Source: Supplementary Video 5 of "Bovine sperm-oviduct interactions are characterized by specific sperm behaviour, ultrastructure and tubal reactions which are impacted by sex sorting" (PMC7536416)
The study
The authors place frozen-thawed bull sperm, either conventional or sex-sorted by flow cytometry, on opened pieces of oviduct from freshly slaughtered cows. They film how sperm behave at the inner surface and use sex sorting as a model of mechanical, chemical and time stress.

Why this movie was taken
It is one of the live recordings of sperm behaviour and shows sex-sorted sperm. The tissue is the ampulla of a cow in diestrus, opened, pinned in a dish and kept at 37 °C in HEPES buffer after about 15 min with about 1 million sperm. The inner surface carries ciliated cells, to which sperm can bind. This is a single grey-scale transmitted-light view, taken with a 40x water immersion objective; no fluorescent signal is shown. The printed clock runs from 0 to about 14.04 s, with about 30 distinct images per second. No scale bar is visible, and the exact time after adding sperm is not given.

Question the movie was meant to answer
How do the head and tail of sex-sorted sperm behave at the oviduct surface?

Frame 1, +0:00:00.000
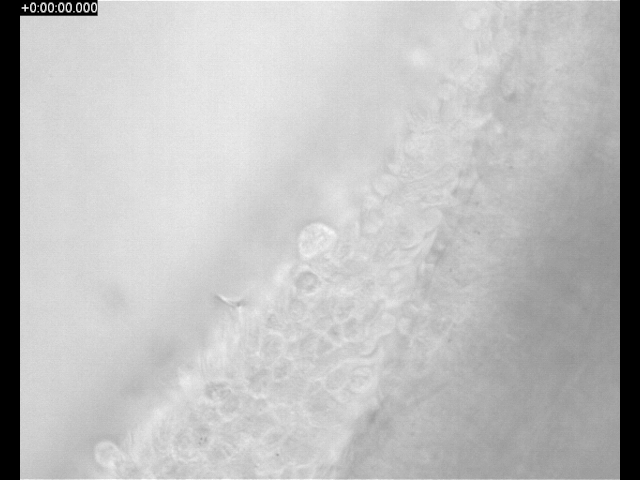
The system is the ampullary epithelium meeting a sex-sorted bull sperm. A mucosal fold lies edge-on to the lumen, its surface built of ciliated cells, whose beating moves fluid and eggs, and of secretory cells. In cattle, sperm are known to attach by the head, through surface proteins that recognise sugars and other receptors on ciliated cells. The flagellum, driven by dynein and ATP, keeps beating; binding prolongs sperm life, and release is thought to need capacitation changes and vigorous, asymmetric beating. Sorting and freeze-thawing can damage membranes and motility, so the test is whether the head holds on and the tail still drives movement.

At the start, the epithelium looks largely intact: cell outlines form a mosaic, and a fine, blurred fringe along the luminal border is probably cilia. A large round cell bulges from the border, perhaps being shed or secretory. Just at the ciliary fringe lies a short, curved, sharply contrasted structure, probably part of a sperm. It is about as long as one epithelial cell is wide, which fits a flat head seen edge-on or a short in-focus stretch of tail. One frame cannot separate these, nor show whether it is attached or beating.

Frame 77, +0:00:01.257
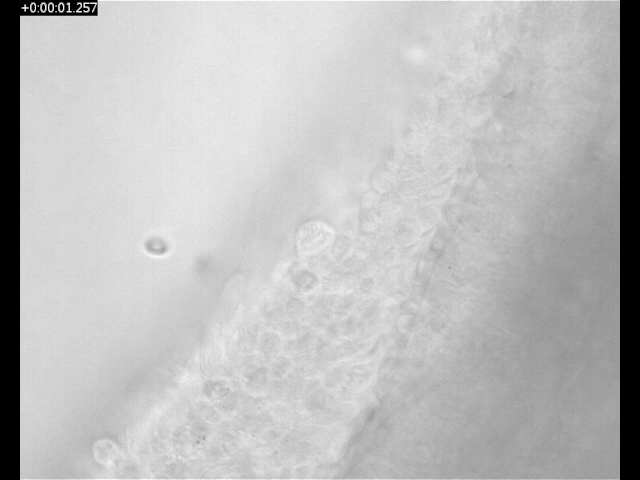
A beating sperm is working against the epithelial surface, with its head at the ciliary fringe. A pale, face-on head outline stays there, its front among the cilia (clearest at 0.60 s). The sharp structure seen first is best read as the rear margin of this head with the neck, which darkens whenever the cell tilts (0 to 0.07 and 0.63 to 0.97 s). From that neck the flagellum lies along the fold toward the bulging cell or rises in a wide arc over the lumen (0.30, 0.43 and 0.53 s). Similar positions return about every 0.1 s, so it beats roughly 10 times a second, or faster if beats fall between images. Such large bends fit dynein-driven sliding of the axoneme's microtubules, so this sperm probably still makes ATP after sorting and thawing. Staying in place while beating suggests tethering, though the bond is not resolved.

By 1.26 s only a faint loop, the head outline, remains. This need not mean release or a stopped beat, because the tail leaves focus within each beat. An oval body in the lumen sharpens at the same time, after drifting slowly along the fold, perhaps in ciliary flow. It could be a loose cell or a sperm head, but no tail is visible.

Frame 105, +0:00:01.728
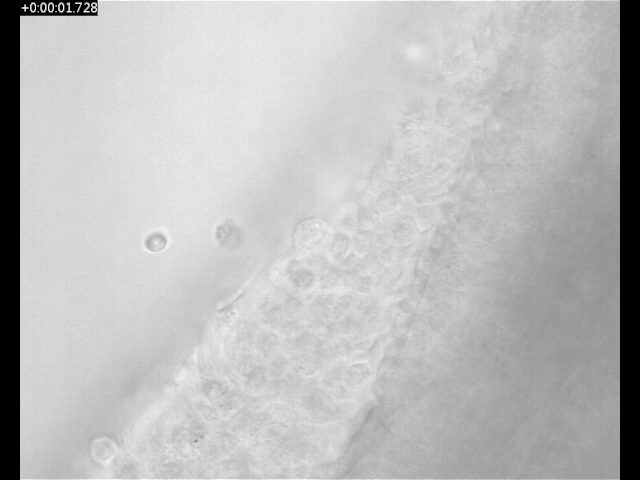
The sperm keeps beating from one place at the ciliary fringe, which strengthens the case for tethering and weakens release as the reason it faded. The faint loop there is its face-on head. Between 1.27 and 1.30 s the tail comes into view as a wide arc over the lumen, arcs again at 1.40 s, and lies along the epithelium by 1.50 s. So the flagellum probably still has ATP, and its large bends would pull on any bond.

The head then rolls onto its edge. By 1.63 to 1.66 s it is a short, straight rod against the fringe, with the thin flagellum continuing from its neck toward the bulging cell; the other end, its front, lies at the cilia. It then looks broader and curved, so the head is probably rocking as the tail turns it. Contact is plausible, but a bond to cilia is not resolved.

A granular body, probably a loose cell, drifts faster along the fold while the oval one barely moves, suggesting local flow from cilia or the sperm tail.

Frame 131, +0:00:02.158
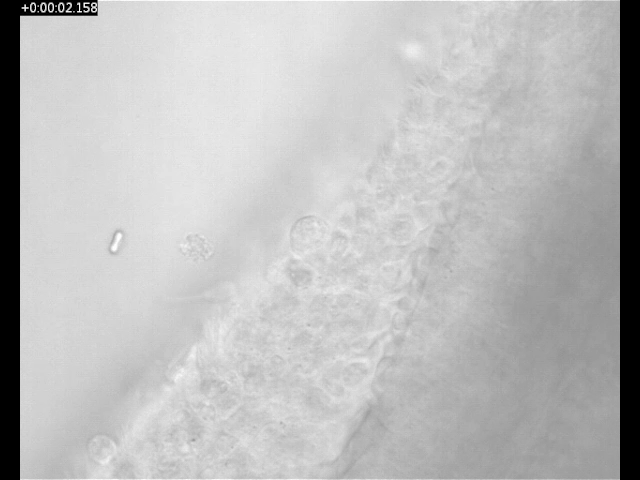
The sperm turns most of the way end for end on its held head, which strongly suggests a pivoting tether. Until about 1.80 s its neck still points toward the bulging cell. By 1.86 s the head has shrunk to a small rounded profile, as expected if the cell tips through depth. From about 1.97 s a pale head reappears with its neck pointing the other way, and by 2.16 s a long, faint flagellum extends away from the bulging cell over the lumen. The change takes only 0.2 to 0.3 s, a few tail beats, so tail torque probably drives it, although ciliary pushing could help. The head stays at nearly the same cilia, beside fine hair-like tufts on the border. The bond itself remains unresolved.

The oval body in the lumen turns from a disc into a narrow, dumbbell-like edge view, so it is more likely a biconcave red blood cell from the cut tissue than a sperm head. After about 1.93 s it and the granular cell are carried away from the fold, the red cell jerking fastest while it tumbles. Unsteady shear flow from cilia or the sperm's tail could do this.

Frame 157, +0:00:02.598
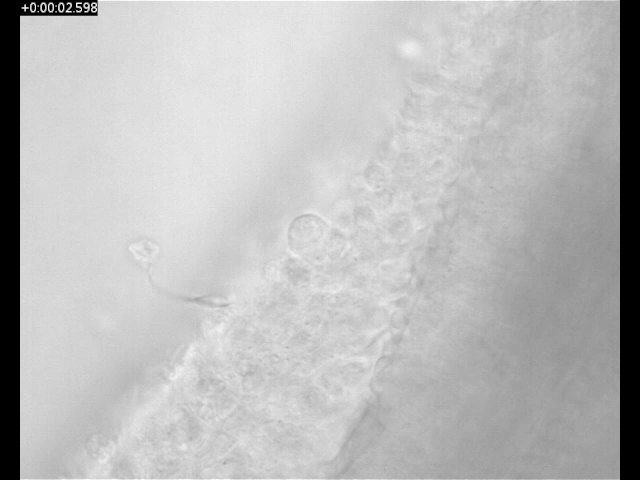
The sperm has completed its reversal and is now seen clearly enough to support tethering by its head. By 2.33 s it is edge-on with its neck and tail pointing away from the bulging cell, close to the opposite of its direction at 1.66 s. Its front end stays at the ciliary tips, just above a tuft of cilia, but lies about 0.8 head length nearer the bulging cell than before, so those cilia have probably bent or the contact has shifted. While the front stays there, the head alternates between a short, rimmed oval (2.37 and 2.46 s) and a long profile (2.40 and 2.50 s) about once per tail beat, as if each beat makes it roll and nod. By 2.60 s the flagellum arcs from its free end far into the lumen. This suggests that the head's front is held by cilia while the tail still beats, though the adhesion molecules are not visible.

The granular cell, drifting slowly outward, abruptly shifts away from the tail and becomes angular as the flagellum reaches it. The tail has probably struck or snagged it, though overlap at different depths is possible. The red cell tumbles out of focus, showing that fluid keeps moving while the sperm stays put.

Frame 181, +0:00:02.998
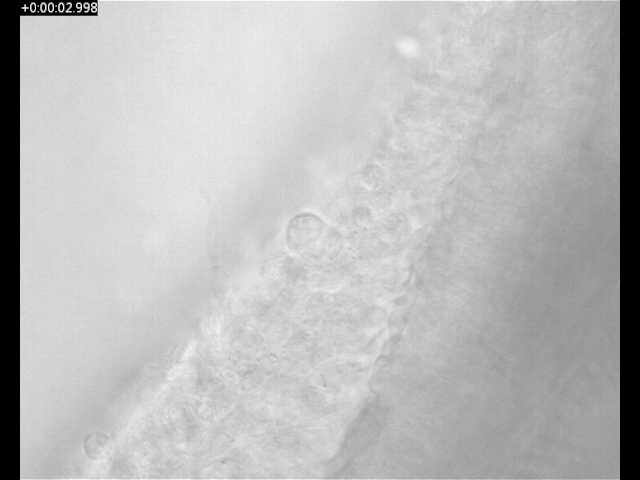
The sperm rocks about its held head with every tail beat, and the strongest evidence yet for head-first tethering is that the front end stays on the ciliary fringe meanwhile. The head goes from a dark, narrow profile at 2.66 s to a pale paddle outline by 2.80 s, confirming a flat head that rolls. From then on its neck flicks between pointing into the lumen (2.83 and 2.93 s) and pointing up along the fold (2.80, 2.90 and 2.97 s), a swing of up to about 100° repeated roughly every 0.1 s. The contact point shifts by less than a head length, as a bond to flexible cilia would probably allow. Such repeated torque without escape suggests a bond stronger than the tail's pull, from a still energised axoneme.

By 3.00 s only a faint filament remains; similar fading at 2.86 s was reversed, so this probably reflects movement out of focus, not release.

The granular cell separates from the visible tail by 2.73 s and looks rounded and knobbly, so any snag was brief; it may be a crenated red cell. It then shifts and blurs, consistent with stirring by the tail or cilia.

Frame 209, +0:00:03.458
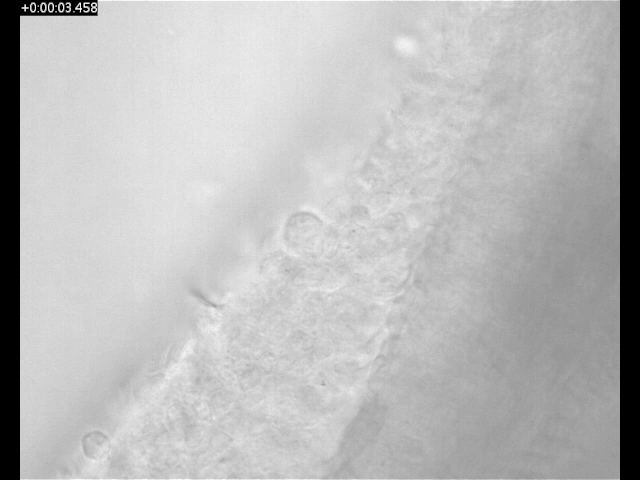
The sperm is still tethered and still driving its tail, so its fading at 3.00 s was not release. Its flagellum is nearly straight at 3.03 s, hooks sharply out over the lumen at 3.06 s, hooks again to the same side at 3.17 s and is straight at 3.20 s. A bend that deep needs strong dynein sliding. Repeated bending to one side suggests a lopsided beat. Hyperactivation is defined by high-amplitude, asymmetrical bending (PMC11340796), but milder asymmetry occurs in bull sperm without it (PMC7353979), and views of a tail moving in depth cannot separate them.

The head then rolls from a pale paddle at 3.20 s to an edge-on rod by 3.30 s, shortens at 3.33 s, and by 3.46 s is a sharp rod standing out from the epithelium, its inner end still at the ciliary tips. The bond therefore probably acts as a flexible hinge. The tail is seldom in focus once the head is edge-on, as expected if it beats roughly in the plane of the flat head.

A blurred body, probably the granular cell, drifts along the fold near the tail tip, then slows. Fluid is moving past the sperm without carrying it off.

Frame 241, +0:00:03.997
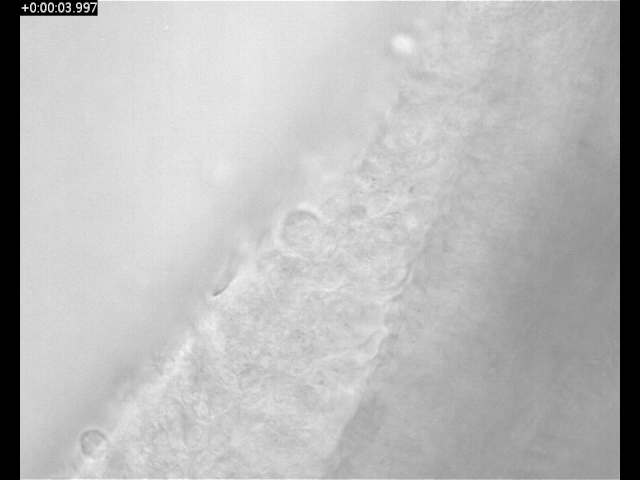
The sperm pivots on its held end, and its head now shows which end that is. The head changes from an edge-on rod standing out into the lumen (to 3.57 s) to a pale, face-on paddle by 3.66 s. At 3.73 s its broader end faces the cilia and its narrower end leads into a faint tail. A bull sperm head is known to be widest toward the front, so this favours attachment by the front. In cattle, seminal plasma proteins called BSPs coat the sperm and mediate binding to the oviduct (PMC11340796), but no protein is visible here.

Two movements now combine. With each beat the neck rocks between pointing into the lumen (3.66, 3.73 and 3.83 s) and along the fold toward the bulging cell (3.70, 3.87 and 3.97 s). Over several beats its average direction shifts toward the bulging cell, while the held end moves about 0.6 head length. This slower turn probably reflects reorientation built up over many beats, as a small, flexible contact acting as a swivel would permit. The tail probably supplies the torque, though cilia could help. The loose blurred body in the lumen drifts slowly along the fold, while the sperm stays held.

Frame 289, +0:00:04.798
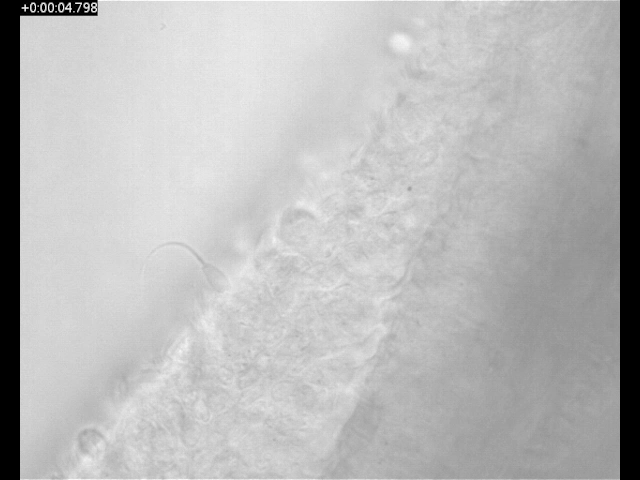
The sperm swings back out from the epithelium on the same anchored end, giving the clearest view so far of head-first tethering. Until about 4.30 s its head lies along the fold with its neck toward the bulging cell, mostly dark and edge-on. By 4.37 s it is a short, end-on profile, so the cell passes through depth rather than straight across the view. By 4.53 s it stands out into the lumen edge-on, and by 4.66 s it has rolled face-on, with its broad front end at the ciliary fringe. Going out edge-on after coming in face-on looks like circling around the contact rather than rocking on a fixed hinge. The front end shifts by nearly a head length between 4.27 and 4.66 s, probably as the cilia bend under the sperm's push, or by slipping along them. A sperm merely pushing into the wall would also point head-in, but lying sideways and returning favours a bond.

At 4.80 s the tail leaves the narrow end of the head and arcs deeply to one side. Its thicker first stretch fits the mitochondria-packed midpiece, whose ATP probably supports the beat. The head outline looks smooth, so no gross sorting damage is evident, though acrosome integrity cannot be judged.

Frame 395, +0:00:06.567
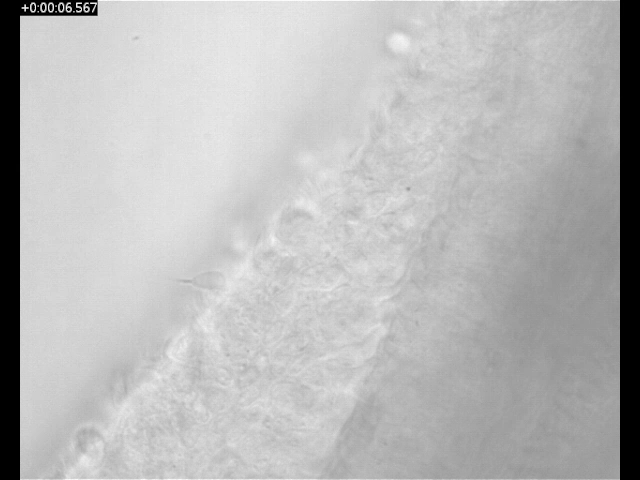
The sperm makes a complete round on its held head, so the bond behaves like a swivel rather than a simple hinge. To about 5.1 s its face-on head points out into the lumen, the neck rocking about 60° with each beat as the tail changes from straight (4.93 and 5.03 s) to deeply hooked (4.80, 4.90 and 5.00 s), always to the same side. The head then tips in depth to a dull, shortened profile by 5.40 s. From 5.50 to 5.97 s it is face-on again with its neck toward the bulging cell, and the flagellum arcs back over the lumen at 5.87 and 5.97 s.

By 6.10 s the head is edge-on along the fold, at 6.27 s short and end-on, and at 6.33 s edge-on in the lumen. By 6.57 s it is face-on, its broad front back at almost the same cilia. This repeats the order seen from 3.7 to 4.7 s, with about 1.8 s between the two outward swings. The repeated order suggests that the body sweeps a cone around the contact. Tail torque probably drives it, perhaps helped by cilia. Return after such wide tilting makes mere pushing into the wall less likely, though the bond itself remains unresolved.

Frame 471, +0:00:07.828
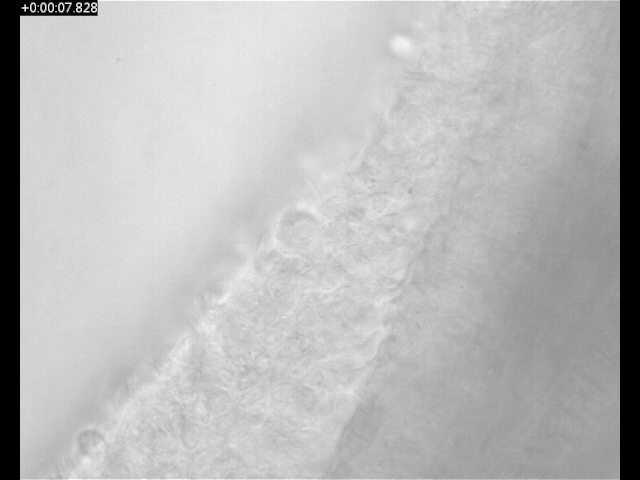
The sperm begins another round on its held head, from pointing into the lumen to leaning along the fold. Until about 6.8 s it stays face-on in the lumen while its neck rocks with each beat: the tail is straight at 6.67 and 6.77 s and hooked to the same side at 6.63 and 6.73 s. From 6.83 s the head tips in depth and looks dark and shortened; at 7.00 s the flagellum rises along the fold and hooks back over the lumen. So the axoneme is still bending strongly, probably supplying the torque, although ciliary pushing could contribute.

By 7.17 to 7.20 s the head is a narrow profile with its neck toward the bulging cell. From 7.27 to 7.67 s it is a pale, face-on paddle whose neck rocks nearly 60° with each beat, while the tail arcs over the lumen (7.47, 7.57 and 7.67 s). Its front end stays within half a head length. It then fades and cannot be identified by 7.83 s. No departure into the lumen is seen, so it has probably tipped out of focus. Release cannot be excluded until the head reappears at the same cilia.

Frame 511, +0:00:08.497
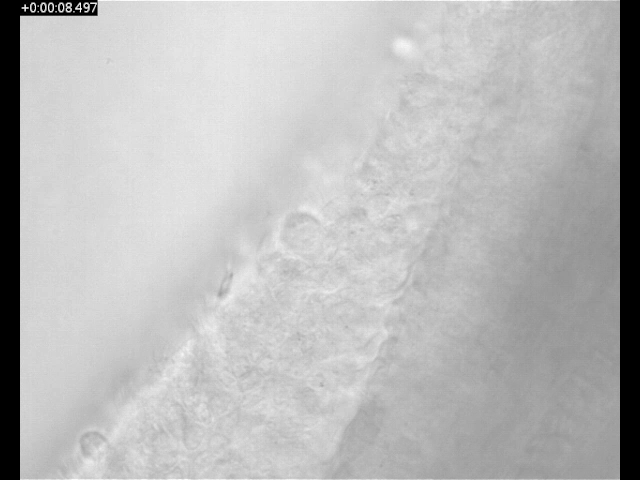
The sperm is still held at the ciliary fringe, so its disappearance by 7.83 s was probably tilting or focus rather than release. By 7.93 s a thin dark profile lies along the fold, pointing toward the bulging cell. At 8.17 s this sharpens into an edge-on head, with a thin filament, probably midpiece, continuing from its neck end. The same edge-on pose along the fold appeared near 4.2 and 6.1 s, so the sperm is returning to it about every 2 s. The tail's wider bending is not resolved here.

The head then flickers between views as the beat rocks it: still edge-on at 8.27 s, a pale, face-on paddle with its neck tilted toward the lumen by 8.40 s, and a narrower profile along the fold at 8.43 s. The front end shifts by only a fraction of a head length. Rolling and rocking this fast about a held tip fits torque from a beating tail acting through a compliant bond to cilia, although the cilia themselves could also rock the head. This does not loosen the hold visibly, which further supports a swivel-like tether.

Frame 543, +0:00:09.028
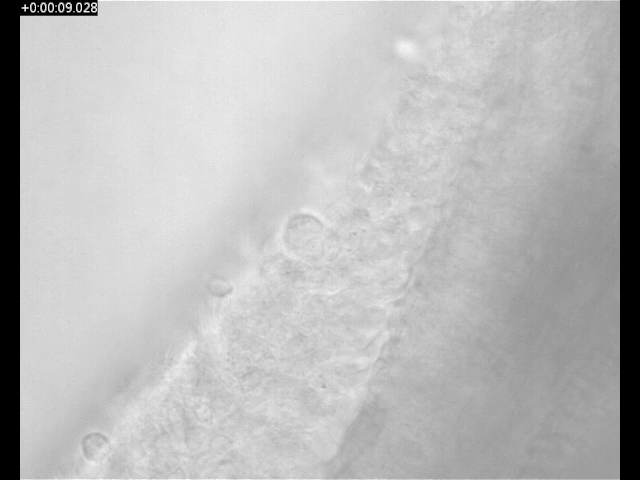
The sperm swings its neck from lying along the fold to pointing out into the lumen, while its front stays near the same cilia. The turn is about 150° and takes under 0.4 s, too large to come easily from a stiff attachment. At 8.53 and 8.63 s the neck and tail still point along the fold. The head then shortens to an end-on profile from 8.67 to 8.83 s, with a thin filament, probably midpiece, already projecting into the lumen. It stands out edge-on at 8.87 and 8.97 s, the filament continuing from its outer end. The cell has again turned through depth, in the same order as before 4.53 and 6.33 s, though this round took longer, about 2.6 s.

Between these rod views the head is short, at 8.93 s and again, as a pale oval, at 9.03 s, so it nods and rolls with each beat. Its front ends about 0.6 head length nearer the bulging cell, so the cilia holding it have probably flexed, or the contact has slipped. Tail torque is the likely driver, although the tail is mostly out of focus and ciliary pushing could contribute. The sperm has not released.

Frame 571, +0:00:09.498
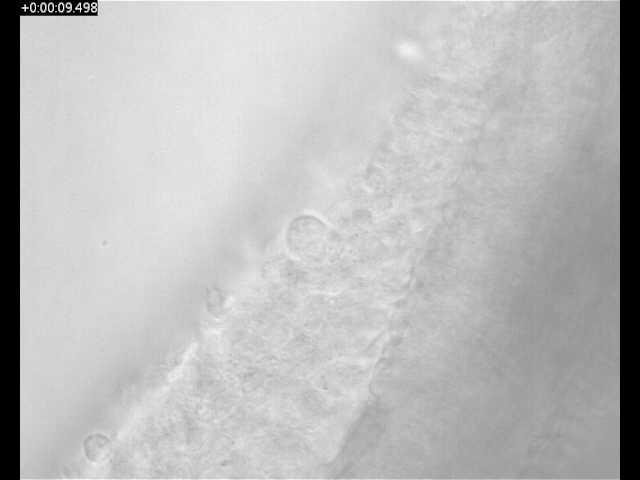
The sperm beats strongly against its tether, its tail pointing out into the lumen while the front of its head stays at the ciliary tips. The flagellum is clearest at 9.17 and 9.27 s, leaving the narrow neck end almost straight and then curving smoothly toward the bulging cell's side. A stiff first stretch with bending farther along fits the known structure of the midpiece, and the axoneme probably still has ATP. In earlier face-on views with the neck out in the lumen, at 4.80 and 6.63 s, the hook pointed the other way. The sperm may now be showing the opposite face of its flat head, so that one lopsided bend appears reversed.

From 9.37 s the tail is largely out of focus and the head alternates between a small rounded profile (9.40 and 9.50 s) and a longer, narrow one (9.43 s). Rolling alone would not shorten it, so it is probably nodding steeply in depth with each beat. Its front lies up to half a head length nearer the neighbouring ciliary tuft, so the supporting cilia probably flexed, although contact slippage remains possible. No release is seen.

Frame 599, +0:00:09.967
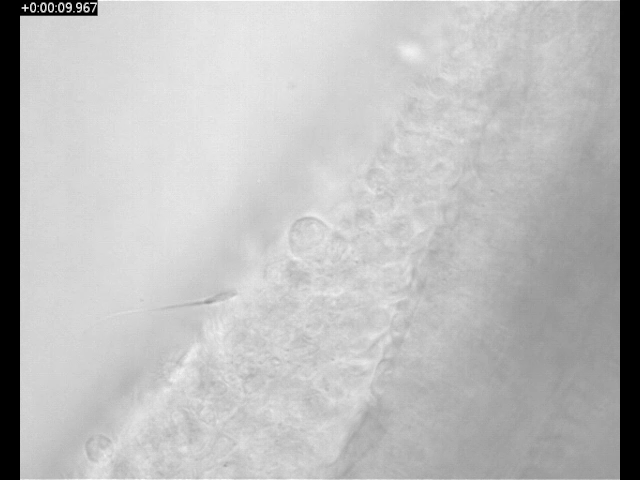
The sperm stops nodding so widely and settles at an angle to the fold, still held head-first, with its tail trailing into the lumen away from the bulging cell. At first the head still alternates about once per beat between a longer profile with a filament (9.53 and 9.63 s) and a small oval (9.60 s), which supports reading the oval as a head tipped in depth.

By 9.74 s the head is nearly edge-on, and a straight stretch about 1.4 head lengths long continues from its neck, roughly as expected for a bull midpiece. Head direction then changes only slightly, while the tail comes and goes: it is faint at 9.87 s and long and nearly straight at 9.97 s. Bull sperm are known to beat roughly in the plane of the flat head, so an edge-on head would probably send the beat through depth.

The front end now lies roughly half a head length nearer the bulging cell, beyond a fan-shaped ciliary tuft. The sperm points that way, so its thrust has probably bent the cilia, though the bond could have slipped. No release is seen.

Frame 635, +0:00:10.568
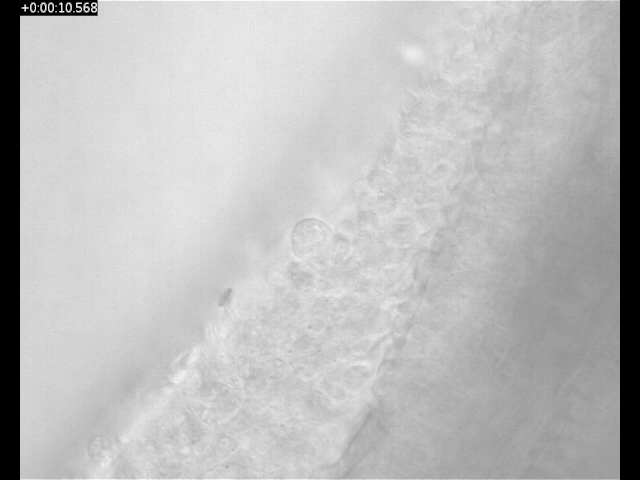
The sperm stays edge-on with its neck away from the bulging cell while its tail beats through depth, and its body then swings down to lie along the fold. The straight tail is in focus at 9.97, 10.03 and 10.13 s; between these, at 10.00 and 10.10 s, only a faint far stretch is seen, separated from the head. This supports the earlier guess that an edge-on head sends the beat through depth.

From about 10.17 s the head again shortens and lengthens with each beat: short and rounded at 10.37 and 10.43 to 10.47 s, and long with a stub of tail at 10.40 and 10.50 s. So it nods in and out of the plane of view rather than tipping once. Its neck now points along the fold, away from the bulging cell, and the front shifts by up to about half a head length. At 10.57 s the head is a dark, still shortened rod. Tail torque is the likely driver of this nodding. Neighbouring cilia change their lean, so they could also rock the head. No release is seen.

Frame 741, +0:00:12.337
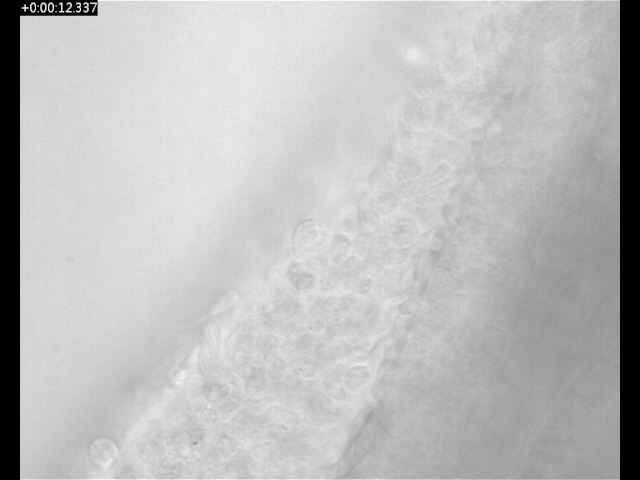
The sperm turns almost end for end twice on its held head, as it did near 2 s, which strongly favours a swivel over a hinge. By 10.73 s it has flipped from pointing away from the bulging cell to lying along the fold with its neck toward it, passing through short profiles at 10.63 to 10.70 s. The flagellum runs along the fold toward the bulging cell at 10.83 to 11.03 s. The head is a rimmed oblique paddle at 11.14 s and edge-on at 11.33 s.

From 11.47 to 11.77 s it is face-on with its neck in the lumen, rocking with each beat. It then alternates between short ovals (11.93, 12.00 and 12.20 s) and longer views with the neck away from the bulging cell (11.97, 12.07 and 12.17 s), and by 12.34 s the neck and a curved flagellum point that way. This second turn is about 165°.

Between 11.1 and 12.34 s the front end moves about 0.9 head length toward the bulging cell, at the tips of the fan-shaped tuft. The long cilia probably flexed, but the bond may have slipped or re-formed on others. Cilia on the neighbouring patch are moving and could add to the tail's torque. No release is seen.

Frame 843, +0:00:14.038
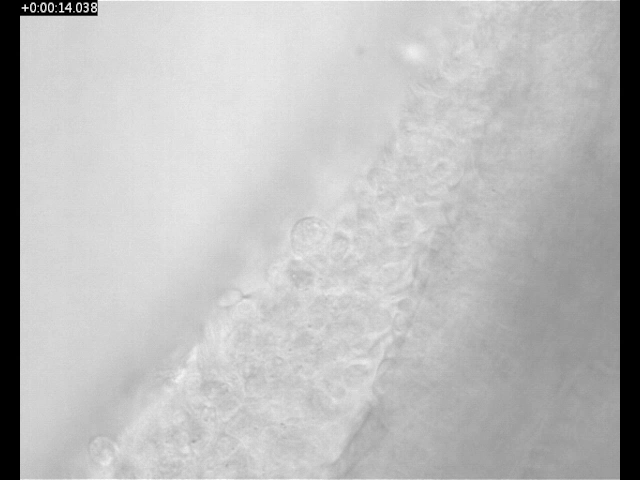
The sperm ends the recording still at the same cilia, having turned almost end for end again. Until 12.7 s it is face-on with its neck and tail away from the bulging cell, the tail curving out over the lumen at 12.43 and 12.53 s and more along the fringe between, so its axoneme is still active. The head then passes through oblique and shortened views. Its neck points inward over the epithelium at 13.03 and 13.13 s, and it is edge-on along the fold at 13.40 s.

By 13.74 s the head is a small rounded profile. From 13.80 s it is face-on with its broad front toward the lumen and its dark neck over the epithelium, and by 14.04 s the neck points toward the bulging cell. It probably reversed by tipping through depth around its held front, which moves roughly 0.6 head length, as flexing cilia would allow.

Throughout the movie this sex-sorted sperm shows no release, suggesting that sorting and freezing left its head able to stay at the cilia and its tail able to beat. It repeatedly turns around its contact instead of holding one direction. Ciliary pushing may help turn it, and the bond itself is unresolved. One sperm cannot show whether sorting weakens binding.

